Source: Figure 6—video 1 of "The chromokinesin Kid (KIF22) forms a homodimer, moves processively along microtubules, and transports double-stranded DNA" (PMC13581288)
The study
The authors purify full-length human and Xenopus Kid, a mitotic kinesin with a motor domain, a coiled coil and a DNA-binding tail, and test its oligomeric state, its behaviour on microtubules and its interaction with DNA, using purified components.

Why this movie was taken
It is part of the in vitro DNA experiments, here with the human protein. There are no cells. Full-length human Kid fused to mNeonGreen (made in Sf9 insect cells) is mixed with Cy3-labelled double-stranded DNA and imaged by TIRF microscopy on taxol-stabilised porcine-brain microtubules fixed to glass, in buffer with ATP. The caption gives Kid as green and DNA as red; in the frames the second colour looks magenta, and overlap would look pale. The microtubules carry a far-red dye that the caption does not list as shown. Single panel, 25 × 8 µm (about 0.13 µm per pixel). Recorded at one frame every 2 s, played at 10 fps; the file contains repeated frames. No clock or scale bar is printed.

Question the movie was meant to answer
How do the Kid and double-stranded DNA signals behave along the microtubule over time, and how do they relate to each other?

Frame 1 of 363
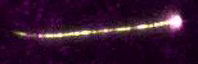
Kid is a kinesin-10 motor that, in dividing cells, links chromosome arms to spindle microtubules and helps push them away from the poles. Its motor domain binds the microtubule and uses ATP to step, in other work toward the plus end [PMC9302971], while its tail binds DNA. Here that linkage is reduced to purified Kid-mNeonGreen, Cy3-labelled double-stranded DNA and one microtubule fixed to glass. Taxol prevents the track from growing or shrinking appreciably, so redistribution along it should reflect binding, unbinding and movement of Kid and its cargo. The experiment asks whether Kid carries DNA or merely shares the lattice with it.

Kid is already loaded along most of the roughly 20 µm microtubule, in uneven patches, and DNA signal accompanies it along nearly the whole coating rather than at isolated sites. Kid and DNA are both most concentrated in a large cluster at one end, which is probably the plus end, where arriving motors would pile up; the frame carries no independent polarity mark. The cluster is saturated, so its Kid-to-DNA ratio cannot be read. Near the opposite end, a small DNA-rich spot sits beside a stretch with little Kid. Overlap in a single frame shows co-occupancy, not transport; directed movement of paired signals would be the test.

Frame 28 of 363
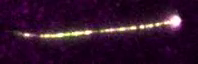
Kid and DNA are now moving together, slowly and in one direction. Near the far end, a Kid patch that looked DNA-poor at the start gains DNA signal, condenses into a compact mixed spot and creeps roughly 0.8 µm toward the large terminal cluster. A mixed patch near mid-lattice shifts by a similar distance the same way. Shared displacement is better evidence for Kid carrying DNA than overlap alone, and its direction supports the cluster end as the plus end.

Other patches barely move, and the Kid coating nearer the cluster resolves into separate spots with gaps between them. Motors there probably gather into assemblies, perhaps bridged by DNA, though local unbinding would also open gaps. The small DNA-rich spot loses its DNA excess as Kid signal joins it. The terminal cluster fades instead of growing: the glow around its saturated core drops by about a third for both Kid and DNA. The coating on the track does not dim, so general bleaching is unlikely; the cluster is probably losing molecules or moving away from the glass, out of the TIRF field.

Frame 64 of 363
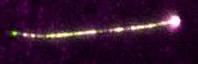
Kid and DNA keep advancing together, and the assemblies move as units. The mixed spot near the far end travels about 0.8 µm toward the terminal cluster, while the front of the long central Kid-DNA stretch and the sparse gap ahead of it shift by a similar amount. Such slow, one-way drift fits teams of Kid motors probably linked through shared DNA, and is hard to explain by random binding and unbinding. Behind the leading spot, a faint mixed trail condenses into a second compact spot that follows it.

At the very tip, Kid appears late and brightens abruptly with little DNA. It has no visible source farther back on the track, so it probably landed from solution, showing that Kid can reach the lattice without much detectable DNA.

Nearer the cluster, the separate spots merge into longer mixed stretches, so that beaded pattern was temporary. The saturated cluster still hides any net gain.

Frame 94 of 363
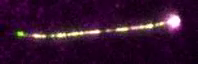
Kid is now advancing with little detectable DNA. The DNA-poor Kid assembly at the far tip leaves it and moves about 0.8 µm toward the terminal cluster, in the same direction as the mixed patches. Kid therefore does not seem to need much DNA to move directionally, which fits the motor driving the motion with DNA as cargo, although DNA below detection could still be present.

Just ahead, the two compact Kid-DNA spots and their faint leading trail lose their separate outlines, spread into a short chain and then gather into one bright patch. Its rear moves about 1 µm, farther than its front, so followers are probably catching up with slower Kid ahead, perhaps held together by shared DNA.

The front of the central stretch advances only about 0.5 µm, while the coating behind it breaks into segments. Crowding or DNA crosslinks may slow that stretch. Nearer the terminal cluster, a segment and the gaps around it travel right up to the cluster's edge and vanish there, while the glow around the saturated core brightens moderately. Arriving Kid and DNA are therefore probably being added to it, although a shift of the cluster toward the glass would look similar.

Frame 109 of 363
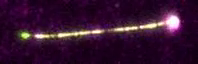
The DNA-poor Kid assembly keeps walking toward the terminal cluster and is now gaining on the mixed patch ahead. It advances about 0.6 µm while the rear of that patch moves only about 0.3 µm, so the gap between them narrows without closing. Kid with less DNA may move faster, but crowding ahead could also slow the mixed patch, and one pair cannot separate these. The chasing assembly also enlarges and shifts slightly toward a mixed signal, probably because it is picking up a little DNA.

Farther along, the front of the central Kid-DNA stretch creeps about 0.3 µm, and the segments behind it close up into a more continuous coating. The faint spot ahead of it crosses the sparse gap much faster, about 0.8 µm, and joins the rear of the next stretch. A small assembly on open lattice can therefore outrun a crowded one, and breaks in the coating open and refill as assemblies move at unequal speeds. The glow around the terminal cluster brightens again for both Kid and DNA, which fits continued delivery.

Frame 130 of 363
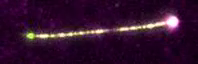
The DNA-poor Kid assembly keeps advancing, by about 0.8 µm, and now reaches the mixed patch ahead, whose centre moves about 0.5 µm. A faint mixed bridge fills the gap late in the interval. Contact does not blend the two: the assembly stays compact and DNA-poor, which weakens my earlier suggestion that it was picking up DNA. The bridge may be Kid running ahead of the assembly or Kid-DNA lagging behind the patch. Meanwhile the patch's DNA-rich rear becomes more evenly mixed, probably as Kid joins it or some DNA leaves.

In mid-lattice, the central stretch breaks into beads and its bright front advances about 0.3 µm, while the bright rear of the next stretch moves about 0.5 µm toward the terminal cluster. The bright assemblies therefore separate slightly, though faint DNA-leaning signal extends into the sparse gap between them. Motor teams on one track advance unevenly, perhaps because local crowding or DNA crosslinking differs. The terminal cluster shows no visible net gain in this interval.

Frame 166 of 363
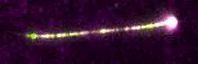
Kid-DNA assemblies keep moving toward the terminal cluster, but the DNA-poor Kid assembly near the far end has stalled. It advances about 0.3 µm, then stops while the mixed patch ahead pulls away and the gap between them reopens. DNA-poor Kid is therefore not consistently faster than mixed assemblies, and their contact did not bind the two durably. A faint mixed spot appears behind it at the tip, probably by landing there.

In mid-lattice, the front of the central stretch resumes moving, by about 0.5 µm. Faint DNA-leaning spots ahead of it now bridge the former gap, while a new sparse region opens behind as its followers lag.

Close to the terminal cluster, Kid signal in one stretch strengthens by roughly a fifth midway through, probably as followers close up or Kid lands there. Whether it also loses DNA cannot be judged, because the video's colour coding switches there in one fixed block. The glow around the saturated cluster brightens for both Kid and DNA, so it is probably still gaining material.

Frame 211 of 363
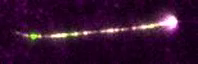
Kid-DNA assemblies keep moving toward the terminal cluster, and they now bunch up by catching one another. Near the far end, the rear of the mixed patch advances about 1.5 µm while the spot just ahead of it moves little. The two fuse into one dense patch. Signal has lingered at that spot's position since the start, so it may mark a site where motors stall repeatedly; crowding and shared DNA could then help hold arrivals there. In mid-lattice, a bright mixed spot travels steadily for about 0.9 µm.

The DNA-poor Kid assembly stays put, so its stall is lasting, perhaps from inactive or aggregated motors. It may not block the whole track: a compact mixed spot appears just ahead of it late on, either having passed it or landed there. More faint mixed signal reaches the tip behind.

The saturated signal of the terminal cluster now extends farther back along the lattice, a hint of arrivals queuing behind it, while the glow around the cluster itself changes little.

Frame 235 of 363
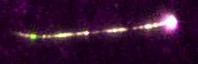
Kid-DNA assemblies keep moving toward the terminal cluster, and the stalled DNA-poor Kid assembly does not block the track ahead. The compact mixed spot beside it pulls away by about 0.5 µm while the assembly stays put at much the same brightness, so it is not visibly losing Kid. Mixed signal behind it strengthens toward the tip, from landing or from arrivals held up there.

The bright spot that travelled steadily before now creeps only about 0.2 µm. Kid-DNA behind it closes up into a nearly continuous train, so followers bunch behind a slowed leader. The mid-lattice stretch fuses its beads as it advances about 0.5 µm.

Nearest the cluster, a small mixed spot moves about 0.8 µm, gaining on the larger patch ahead. The saturated extension behind the cluster retracts as the cluster's own glow brightens clearly for both Kid and DNA. The queued material has therefore probably merged into the cluster, although local unbinding could also have thinned the extension.

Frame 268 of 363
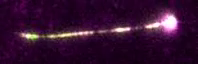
Kid-DNA teams are still moving toward the terminal cluster, and the mid-lattice stretch is compacting as its rear catches its front. The rear advances about 0.9 µm and the front only about 0.5 µm, while the separate beads inside fuse into one dense patch. A small, faint DNA-leaning assembly seems to separate from the front midway, then outruns the patch, covering about 0.5 µm in its last stretch while the front covers 0.3 µm. Small teams on open lattice may therefore move faster, whereas crowding or DNA crosslinks probably slow large ones.

Nearer the far end, the dense mixed patch loosens into a more even train whose front creeps about 0.5 µm, so fused assemblies can also spread out again. At the stalled DNA-poor Kid assembly, mixed signal condenses just behind it late on, suggesting partial obstruction even though earlier traffic left it behind.

Next to the terminal cluster, the small mixed spot joins the patch ahead. A dimmer neck separates that patch from the cluster, but the neck itself is a moving gap that travels to the cluster's edge, so the Kid-DNA ahead of it has probably been delivered. The cluster's glow stays high and rises only slightly.

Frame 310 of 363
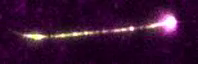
The stalled Kid assembly is moving again, now mixed with DNA. A bright mixed patch closing from behind runs into it early on; DNA signal at the assembly nearly doubles and Kid rises too, leaving little of its Kid excess. Its bright core then advances about 0.4 µm toward the terminal cluster. A small mixed spot emerges ahead of it and a second follows closely, until all three merge into one elongated assembly. Fresh Kid motors arriving with DNA may have freed or towed it, although its own motors could have recovered, or the newcomers could be moving through it. Its stall was therefore probably not permanent, as I had suggested.

Farther along, the even train breaks into beads that creep only about 0.1-0.2 µm, and the dense mid-lattice patch loosens into a compact leading spot with fainter followers. Its front still advances about 0.5 µm, so compaction is reversible.

At the terminal cluster, Kid-DNA signal fills the dim neck as the adjoining patch fades. This suggests delivery, but the cluster's glow shows no clear gain, and local unbinding could contribute to the fading.

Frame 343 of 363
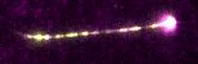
Kid-DNA teams continue toward the terminal cluster, and the assembly that had stalled near the far end keeps walking. By mid-interval the elongated assembly resolves into a Kid-rich core and a compact, more DNA-rich spot just ahead. The two then advance in tandem by about 0.3 µm, with a roughly constant spacing. They may be linked by DNA or simply matched in speed, but the merger noted before did not mix their contents.

In the train ahead, the lead bead hardly moves, while a follower covers roughly 0.7 µm and closes up with the bead in between. Faint mixed signal emerges beyond the stalled leader, so that bead does not completely block the track, unless the signal landed there.

The mid-lattice leading spot lengthens into a bar whose front moves about 0.7 µm. Signal behind it thins, probably because motors leave faster than followers replace them. The patch beside the cluster creeps closer, but the cluster's glow does not brighten for DNA and dims slightly for Kid, so arrivals no longer outpace losses or bleaching there.

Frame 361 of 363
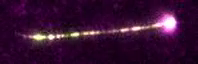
Kid-DNA teams are still moving toward the terminal cluster, but the tandem pair near the far end comes apart. The compact DNA-rich spot walks on steadily for about 0.5 µm while the Kid-rich core stays put, so their earlier matched motion did not reflect a durable link. A mixed spot trailing the core closes up and joins it. The core has probably stalled again and is gathering arrivals, while motors ahead of it remain free to step. The DNA-rich spot gains on a bead that barely moves.

Ahead, the rear of a Kid-rich patch advances about 0.5 µm and its front only about 0.2 µm, compacting it. The previously stalled leader spreads into a short chain reaching forward, so its motors were probably held up only temporarily, although local landing could contribute.

The mid-lattice bar hardly moves, while faint mixed signal bridges the gap to the cluster. The patch beside the cluster thins into the neck, consistent with delivery or unbinding; saturation still leaves this unresolved.

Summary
Kid uses ATP to step along a microtubule while its tail binds DNA, and in this purified system it carries DNA toward one end, probably the plus end. Kid already coats most of the track at frame 1, with DNA along nearly all of the coating and a saturated mixed cluster at that end. From about frame 28, Kid-DNA patches creep one way as units. DNA-poor Kid lands at the far tip before frame 64, walks at about 50 nm/s (64-130), stalls from about 145, then advances again after a mixed patch runs into it from behind (268-310). Elsewhere, assemblies advance unevenly, catch up, fuse and loosen again, so the continuous coating becomes separate spots and sparse gaps by frame 361. Kid on the track falls by about a fifth and DNA by about a tenth, from net loss, delivery to the cluster or bleaching. The cluster's surrounding glow falls until about frame 46, then rises strongly to about 268.

Each recorded image is shown three times, so the 363 frames hold 121 images and cover about 4 minutes. Patches typically move at about 25 nm/s, and many sections range from almost stationary to about 50 nm/s.

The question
Kid and double-stranded DNA largely overlap and move together, slowly and in one direction, toward the terminal cluster. Both signals have the same median speed, and only a few percent of local shifts run backward. This makes transport of DNA by Kid much likelier than chance overlap, although video compression blurs colour at fine scale and limits how exactly the two can be compared. The ratio is not fixed: DNA-poor Kid walks in frames 64-130, so motion does not seem to need much DNA. The paper's movie of human Kid motility (Figure 1—video 2) also shows directed runs, mixed with pauses and back-and-forth motion. DNA-leaning spots move too and may carry Kid too dim to see.

Delivery is likely: patches and gaps travel up to the cluster and vanish at its edge. Between frames 46 and 268 the glow around its saturated core roughly triples for DNA and more than doubles for Kid. DNA ends about 40% above its starting level, while Kid returns to it. The cluster moving toward the glass could contribute to the rise. Polarity is inferred, and without Kid-free DNA or no-ATP controls, Kid's necessity for DNA movement and its ATP dependence are not tested here.

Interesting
1. Kid-DNA assemblies fuse and loosen, and leaders stall while followers close up (166-211, 268-310). Some stalls hold one place for long periods, including one nearer the far end from frame 1 and one in mid-lattice from about 205, while faint small assemblies cross open gaps faster than large ones. Crowding, DNA bridging, inactive Kid or lattice defects could produce such traffic. I am confident of the behaviour, less of the cause. Vary Kid density and DNA length, include DNA too short to bind two motors, and test whether stall sites recur after Kid is washed out and replaced.

2. A stalled DNA-poor Kid assembly advances after a mixed patch joins it (268-310), then its Kid-rich core stalls again (343-361). DNA-bound motors may tow or reactivate it, its own motors may recover, or the newcomers may pass through it. Confidence in a DNA effect is low. Add DNA by flow to stalled Kid and compare many restart rates with buffer alone.

3. The terminal cluster lies roughly 0.6-0.7 µm nearer the far end by frame 361. Background spots shift about 0.25 µm the same way, so roughly 0.4 µm remains after drift. The tip could be shortening under dense Kid, or the cluster could be slipping, rotating or losing its outer part. Confidence is low to moderate. Track the far-red microtubule end against fixed beads, with and without Kid and ATP.

